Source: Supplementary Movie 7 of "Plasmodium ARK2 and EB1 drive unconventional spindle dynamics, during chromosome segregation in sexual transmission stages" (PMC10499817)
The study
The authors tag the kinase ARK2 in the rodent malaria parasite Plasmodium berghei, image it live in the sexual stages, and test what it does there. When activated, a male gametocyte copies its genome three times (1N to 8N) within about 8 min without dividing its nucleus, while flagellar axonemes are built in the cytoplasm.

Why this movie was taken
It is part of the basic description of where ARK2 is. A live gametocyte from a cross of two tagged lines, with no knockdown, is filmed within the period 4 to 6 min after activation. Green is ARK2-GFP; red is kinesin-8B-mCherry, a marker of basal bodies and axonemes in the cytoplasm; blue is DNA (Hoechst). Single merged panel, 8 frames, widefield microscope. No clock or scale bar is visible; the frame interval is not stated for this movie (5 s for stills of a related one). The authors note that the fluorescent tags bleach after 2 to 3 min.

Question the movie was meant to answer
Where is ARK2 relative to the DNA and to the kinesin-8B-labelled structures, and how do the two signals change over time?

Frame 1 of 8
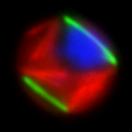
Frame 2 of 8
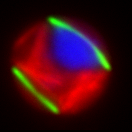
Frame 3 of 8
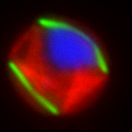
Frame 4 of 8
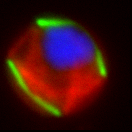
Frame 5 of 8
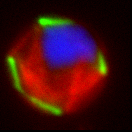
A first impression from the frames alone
ARK2 leaves the midzone and ends at the poles, unlike an anaphase Aurora B. Seen: on both spindles ARK2 thins at the centre while the ends stay bright (frames 2-5), then survives only as four polar foci (frames 6-8). No midzone pool appears at any stage. Established: in animal and yeast cells, Aurora B-type kinases move to the spindle midzone at anaphase, whereas Aurora A-type kinases favour poles and nearby microtubules. Inference: ARK2 behaves here more like a half-spindle, polar or kinetochore-linked kinase than a midzone kinase, so mitosis without nuclear division may not use a midzone Aurora signal, or may use another Aurora-related kinase for it. The bridge, two-rod, two-focus sequence resembles the one known for kinetochores, so ARK2 could be riding on chromosomes or on microtubules.

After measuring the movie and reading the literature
Malaria kinase ARK2 leaves spindle centre for poles
On all seven spindles measured in five dividing male malaria parasites the kinase ARK2 dimmed in the middle as the spindle stretched, usually ending at the poles, but one spindle held a passing central patch, and the authors already describe the pattern and liken ARK2 to the pole-type Aurora.

Not everything in the first reading holds. ARK2 does empty from the spindle centre, but the absolute statement that no central pool ever appears fails on one of seven spindles, and the mechanism is untested because no movie shows live tubulin or photobleaching.

In this gametocyte both spindles behave as described. The central minimum falls from 0.42 to 0.10 of end brightness in four frames on the upper spindle and from 0.76 to 0.12 in six on the lower, as the arcs lengthen by 40-50%. The dip is already present in frame 1 and a thin bridge persists until the halves part. Frames are individually stretched and black-clipped, so a faint late pool could be missed; frame 8 is not comparable.

Central dimming repeats on 7 of 7 ARK2 spindles in five cells, with GFP or mCherry. All six spindles followed far enough split into polar foci. The exception to a clean central gap is Movie 2's upper spindle, where a broad patch near the centre lasts from frame 8 to 11 and is too bright for Hoechst bleed-through. It vanishes on splitting, and tilt or unequal halves could explain it.

The measurement finds central pools where they are expected. In Movie 5, NDC80 is 1.30 at the centre while ARK2 in that cell is 0.55, and NDC80 follows about two frames later. Movie 4 agrees until its bridge ends. In both cells, then, ARK2 is not simply riding on kinetochores. EB1 is less clear: one spindle of Movie 12 stays centrally bright when long, but the other dims at a shorter length than an ARK2 spindle does, so I claim no order between them. ARK2 could merely follow microtubule density; kinesin-5 goes through the same shapes.

The pole-type reading belongs to the authors. They report collapse to foci, ARK2 moving before NDC80, and ARK2 as probably the polar Aurora with ARK1 as the equatorial one (Fig. 1B). Supplementary Fig. 4D is this movie. Later papers blur the label: ARK1 itself lies on spindles and poles and is discussed with ARK2 at equatorial spindles, and P. falciparum ARK2 is credited with some Aurora B-like functions. Whether this mitosis lacks a midzone Aurora signal is not tested here.

What is left beyond print is a set of profiles and one unexplained central patch. ARK2 with live tubulin in one cell, unscaled, with photoconversion of the centre, would settle both.

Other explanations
1. ARK2 only reports microtubule density (about 0.5; compatible with the above). For: ARK2 overlaps spindle tubulin in fixed cells; kinesin-5 shows the same bridge, rods, foci. EB1, a reported full-length spindle binder, follows the same end sequence. Against, weak: EB1's upper spindle keeps a central value of 1.15-0.95 at 76-87 px. But EB1's lower spindle falls to 0.40 at 70 px and 0.20 at 68 px, lower than ARK2's 0.56 minimum at 68 px on the lower spindle of Movie 7, so there is no consistent ARK2-before-EB1 order. Not testable without live tubulin.
2. ARK2 rides on kinetochores or chromosomes (0.07). Against: opposite profiles in the same cell, 2 of 2 cells. For: overlap, Pearson above 0.6 in the paper.
3. Bleaching, drift, focus, scaling (under 0.05 for the dip; about 0.3 that a weak late pool is hidden by clipping).
4. A midzone ARK2 pool exists on some spindles (about 0.25). For: 1 of 7 spindles, four frames, survives Hoechst correction. Against: 6 of 7; the patch is broad, partly off-centre, near the DNA and on a tilted, asymmetric spindle, so overlap of unequal half-spindles or out-of-focus bundle is equally possible. It disappears at splitting, unlike an anaphase Aurora B.

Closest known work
PMC10499817 (opened, passages and figures): the source and nearest; same sequence, same ARK2-before-NDC80 order, same polar/equatorial argument. Left as new: only numbers along the spindle and the one-spindle central patch.
PMC7340582 (opened, passages): NDC80 bridge, two rods, two foci; kinetochore marker.
PMC7591757 (opened, passages): kinesin-5 bridge, rods, foci; a motor.
PMC10199041 (opened, passages): EB1 coats full-length spindle microtubules and splits into foci; no ARK2.
PMC12946202 (opened, passages): ARK1 is the core of the divergent INCENP complex, co-locates with ARK2 on spindles and lies further out at poles; discusses ARK1 and ARK2 'at equatorial spindles', contrary to a purely polar ARK2.
PMC13439184 (opened, passages; abstract): ARK1 at poles, spindles and kinetochores; ARK1-INCENP-A in male mitosis.
PMC11423587 (opened, passages): P. falciparum ARK2 at poles and near centromeres in schizogony; credits ARK2 with some Aurora B-like functions, also against a simple polar label.

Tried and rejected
ARK2-before-EB1 order: withdrawn. 'No central pool ever' across ARK2 movies: withdrawn after profiling Movie 2. Hoechst bleed-through as the cause of the Movie 2 patch: green/blue ratio inside DNA is 0.007-0.085, too small. Intensity tracking to separate transport from release: not possible, frames rescaled. Movie 4 frame 17: only one half segmented, discarded. Movie 7 frames 6-8: the traced path crosses dark nucleus, so these show absence above background only. Chromosome-riding: disfavoured by Movies 4 and 5.

